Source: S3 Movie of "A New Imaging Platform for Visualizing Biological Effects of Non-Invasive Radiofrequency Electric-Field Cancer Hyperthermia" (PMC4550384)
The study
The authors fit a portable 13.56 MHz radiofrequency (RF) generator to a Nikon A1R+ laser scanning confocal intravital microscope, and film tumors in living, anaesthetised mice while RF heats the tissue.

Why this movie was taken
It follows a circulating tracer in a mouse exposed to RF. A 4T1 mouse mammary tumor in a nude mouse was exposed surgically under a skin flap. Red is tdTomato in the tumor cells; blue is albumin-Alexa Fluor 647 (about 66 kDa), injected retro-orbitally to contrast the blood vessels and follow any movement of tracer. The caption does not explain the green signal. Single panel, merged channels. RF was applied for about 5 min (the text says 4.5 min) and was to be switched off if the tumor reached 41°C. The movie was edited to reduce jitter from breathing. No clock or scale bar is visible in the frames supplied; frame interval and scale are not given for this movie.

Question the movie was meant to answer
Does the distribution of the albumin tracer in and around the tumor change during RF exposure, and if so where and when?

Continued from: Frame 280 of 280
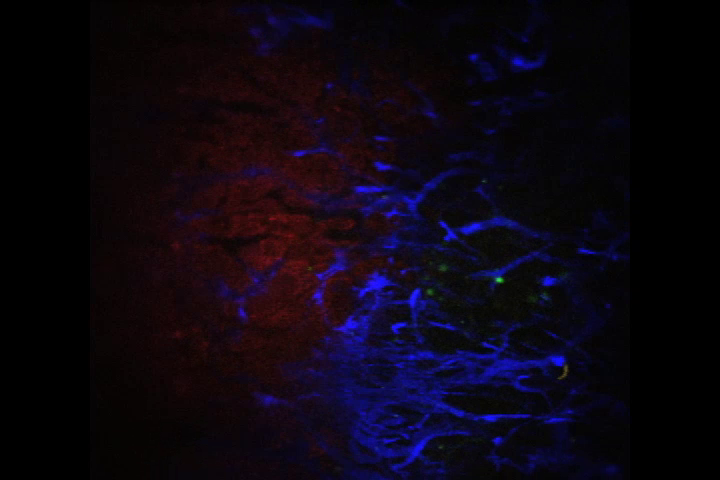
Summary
Host vessels deliver albumin to a tdTomato-positive 4T1 tumor. In other tumors, vessel permeability to macromolecules varies from nearly impermeable to very leaky (PMC2363402). At frame 1, albumin marks mainly host and border vessels, with faint traces inside the tumor. From frames 36–101, cancer cells sharpen and branched tumor vessels appear as nearby host vessels fade. A diagonal tumor vessel emerges around frames 101–141, then largely disappears by 176. A longer one connects the far-side track to the host-facing edge by frame 211 and persists through 246. From frames 256–280, tdTomato and upper-margin albumin dim, while border vessels peak around 264 and lower-corner strands return.

The tissue left its starting plane and largely came back. A crescent-shaped object in host tissue fades by about frame 60 and returns from about 258, and host vessels and lower-corner strands reappear displaced together. This return separates two changes. The lower-corner fan is no brighter than at frame 1, so it is re-exposed structure. Several tumor vessels, however, hold much more albumin late than when the same cancer cells were in view early.

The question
Probably yes for tumor vessels; not shown for the tissue between them. When frames 264–276 are compared with early frames (about 13–61) showing the same cancer-cell pattern, albumin has appeared in the V-shaped cleft, the branched and long tumor vessels and the curved vessel at the lower tumor edge. Midway up one arm of the V, it rises at least fivefold between frames 20–36 and 272–276. Host vessels and lower-corner strands at the matching plane gain little or nothing. The V begins filling by frames 36–58; onset elsewhere is obscured by movement.

Between vessels there is no lasting gain: a faint diffuse signal rises and falls roughly with tdTomato, as out-of-focus light or bleed-through would. The jump at frame 141 and many opposite gains and losses remain displacement. Small mismatches in depth could exaggerate the filling. RF-driven dilation, intermittent tumor flow and slow tracer arrival all fit. Without an RF time mark, temperature record or unheated control, heating cannot be named as the cause.

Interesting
1. The V-shaped cleft fills while its neighbouring cells match (frames 20–36 against 264–276). Its two arms begin dark; one fills first, the other partly later, and the wide upper part stays dark. It is probably a vessel path beside or within a stromal seam. Confidence is moderate for new filling, low for its cause. Perfused lectin, CD31 and z-stacks before and after sham RF would test this.

2. The tissue leaves and partly regains its starting plane, with net sideways and upward displacement (frames 1, 141, 280). Upward movement dominates after about frame 230. Confidence in displacement is high; its cause is unknown. Thermal expansion followed by cooling, swelling or altered muscle tone could contribute. Repeated z-stacks with a stationary reference, temperature and breathing records, and sham RF would separate these.

3. A green object stays near the same tumor-edge site (frames 1, 101, 176, 246), while other spots recur in host tissue. The edge object could be a resident autofluorescent phagocyte, a lodged cell or debris. Confidence is moderate that it is not freely circulating, low on identity. Spectral imaging and macrophage or endothelial labels would help.

